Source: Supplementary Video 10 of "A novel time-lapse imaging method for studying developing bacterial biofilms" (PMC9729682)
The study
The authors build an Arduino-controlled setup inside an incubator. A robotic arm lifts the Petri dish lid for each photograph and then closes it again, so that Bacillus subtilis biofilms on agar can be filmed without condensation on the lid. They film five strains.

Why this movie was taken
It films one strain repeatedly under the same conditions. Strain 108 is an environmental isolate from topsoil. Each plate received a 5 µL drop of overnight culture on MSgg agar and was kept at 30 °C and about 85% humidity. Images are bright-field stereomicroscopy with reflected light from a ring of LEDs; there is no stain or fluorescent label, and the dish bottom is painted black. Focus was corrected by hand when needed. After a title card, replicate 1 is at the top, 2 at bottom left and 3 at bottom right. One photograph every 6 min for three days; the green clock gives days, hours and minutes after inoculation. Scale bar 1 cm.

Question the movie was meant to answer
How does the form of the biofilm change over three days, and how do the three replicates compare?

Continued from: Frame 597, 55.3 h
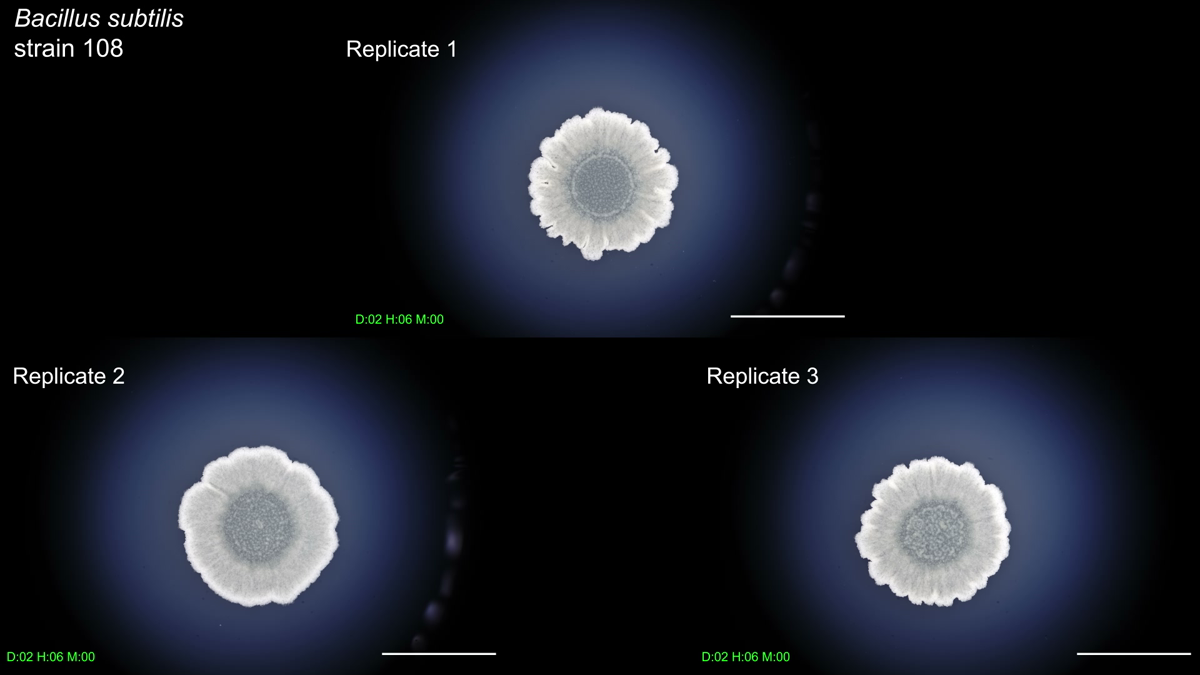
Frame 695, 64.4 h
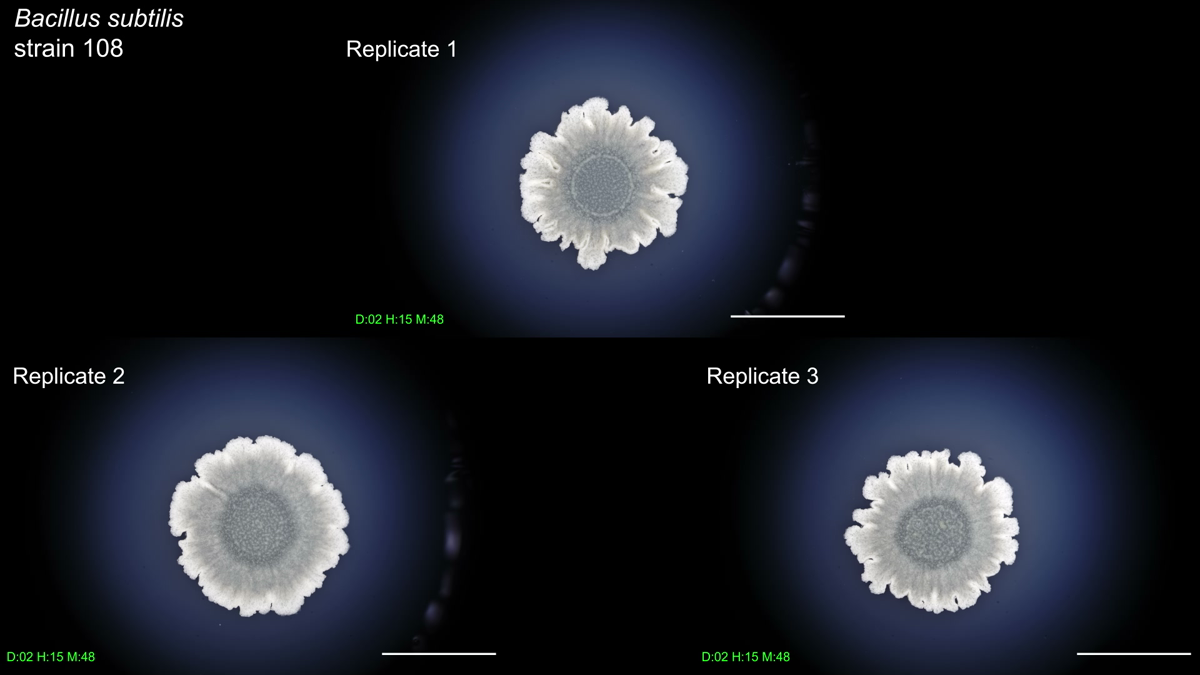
The fronts are breaking into separate lobes: the lobe tips keep advancing at about 0.08 to 0.10 mm/h, while the deepest clefts gain only about 0.01 mm/h in replicate 1, 0.03 in replicate 3 and 0.06 in replicate 2. By the 63 h 48 min clock the colonies measure about 14.9, 15.9 and 15.0 mm on average (replicates 1 to 3). Replicate 2, the smoothest until now, gains its first clear extra notches by about 56 to 60 h, then many more by 64 h, so it joins the others' scalloped form late. That favours a shared growth instability, with founding differences probably affecting when it begins. Tips reaching fresh agar while clefts share depleted medium would explain it, so nutrients may limit growth locally even though tip speed is sustained. In replicates 1 and 3 more lobes close over clefts, leaving narrow gaps.

Behind the lobes, the inner ring turns duller and radially streaked, most clearly in replicate 2, where it approaches the founding disc in brightness, although the disc stays distinct by its fine mounds. These mounds now extend just beyond the drop outline. The agar brightness barely changes, so exposure alone is unlikely; wetting, cell lysis or altered matrix are possible. Large wrinkles remain absent.

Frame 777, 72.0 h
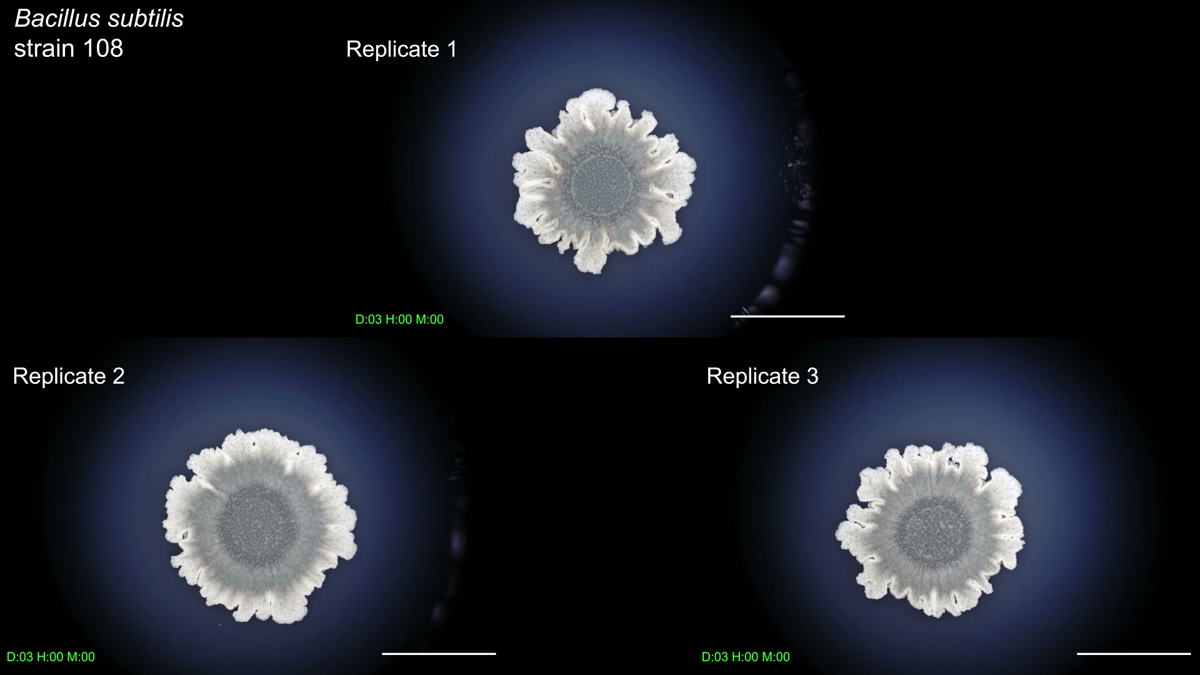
The colonies end day three still expanding, now by lobes that widen, split at their tips and merge around lagging clefts. At the 72 h clock they measure about 16.1, 17.2 and 16.1 mm (replicates 1 to 3), an advance of 0.07 to 0.08 mm/h: roughly a quarter to a third below the mid-movie rate, perhaps through nutrient limitation or drying. In replicate 2, lobes close over two clefts by about 67 h, leaving small dark gaps; replicate 3 traps a larger one by about 69 h. Fusion between neighbouring lobes thus occurs in all three colonies, although depletion probably slows growth in the clefts.

The duller zone keeps moving outward, but more slowly than the front in replicates 2 and 3, confining strong scattering to the lobes. Its presence in all three colonies suggests an age-dependent change such as wetting, lysis or sporulation, which remain indistinguishable here. The founding discs stay recognisable inside it by their fine mounds and, in replicate 1, by the old drop-edge line.

The replicates thus share size, zoning and lobed form, but differ in cleft depth and lobe position. Radial ridges border some clefts, but no large wrinkle network formed.

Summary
*Bacillus subtilis* strain 108 builds a colony in which edge cells on fresh medium expand outward while older biofilm changes behind them. After the agar took up the drops within 24 min, founder cells filled three footprints 5 to 5.6 mm wide by 10 h, repeating each drop's outline. Replicate 1 showed a rim first and then filled from spots scattered across its disc, replicates 2 and 3 from coarser patches, probably reflecting how cells were deposited. From about 11 h the films became opaque while thin margins spread outward, and by 28 h each colony had a dense, strongly scattering growth ring around a duller founding disc, consistent with layered cells and matrix. The edge then advanced at roughly 0.1 mm/h, so diameters rose by nearly 0.2 mm/h to 16–17 mm at 72 h, with the edge slowing to 0.07–0.08 mm/h. Fronts became lobed, probably because leading tips reach fresh nutrients while clefts share depleted medium; some lobes later fused around gaps. The founding discs gained fine mounds and ridges, and a duller zone spread outward from the centre, clearest after 54 h. Gene expression, matrix and sporulation were not measured.

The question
The form passes from a thin film (10 h 12 min), through a disc with a dense ring (28 h 12 min), to a lobed ring (54 h), and finally to scattering lobes around a broad dull centre (72 h). All three replicates follow this order, and their final mean diameters, about 16.1, 17.2 and 16.1 mm, lie within about 7%. They differ in detail: replicate 1 clefts earliest and deepest, replicate 2 stays smoothest until about 56 to 60 h, and replicate 3 keeps a mottled centre. The movie answers the descriptive question clearly for these plates. It answers reproducibility only partly, with three colonies, and does not show what causes the differences.

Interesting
1. The dull zone trails the front. At 72 h it reaches roughly where the edge stood 30 h earlier in replicate 2, 33 h in replicate 3 and 37 h in replicate 1. Older biofilm may become wetter, lyse or sporulate. I am fairly sure of the pattern, unsure of the cause. Wettability tests, viability stains and spore reporters on radial samples could decide.

2. Lobing begins at different times, yet all fronts end lobed. From 54 to 64 h lobe tips advance at 0.08 to 0.10 mm/h while replicate 1's clefts almost stop. Nutrient competition could amplify small founding differences; founder location and density do shape *B. subtilis* colonies in mixed-strain tests (PMC9122948). Lineage differences or mechanical folding are alternatives. My confidence is moderate. Varying glycerol, glutamate and agar stiffness, and mixing differently labelled cells of this strain, would separate them.

3. The founding pattern lasts for days without freezing. Replicate 1's drop-edge line and replicate 3's mottles stay in place, yet fine mounds and short ridges appear in the discs, first in replicate 3, then 2, then 1 (clear by about 50 h), and later extend just beyond the drop outline. Early matrix may fix cells in place while thickening, small-scale buckling or indentation of the agar adds relief; no large wrinkle network forms, perhaps because spreading relieves growth stress. The pattern is clear; the explanation is a guess. Tracking fluorescent founders, measuring surface height and deleting *eps* or *tasA* would test it.

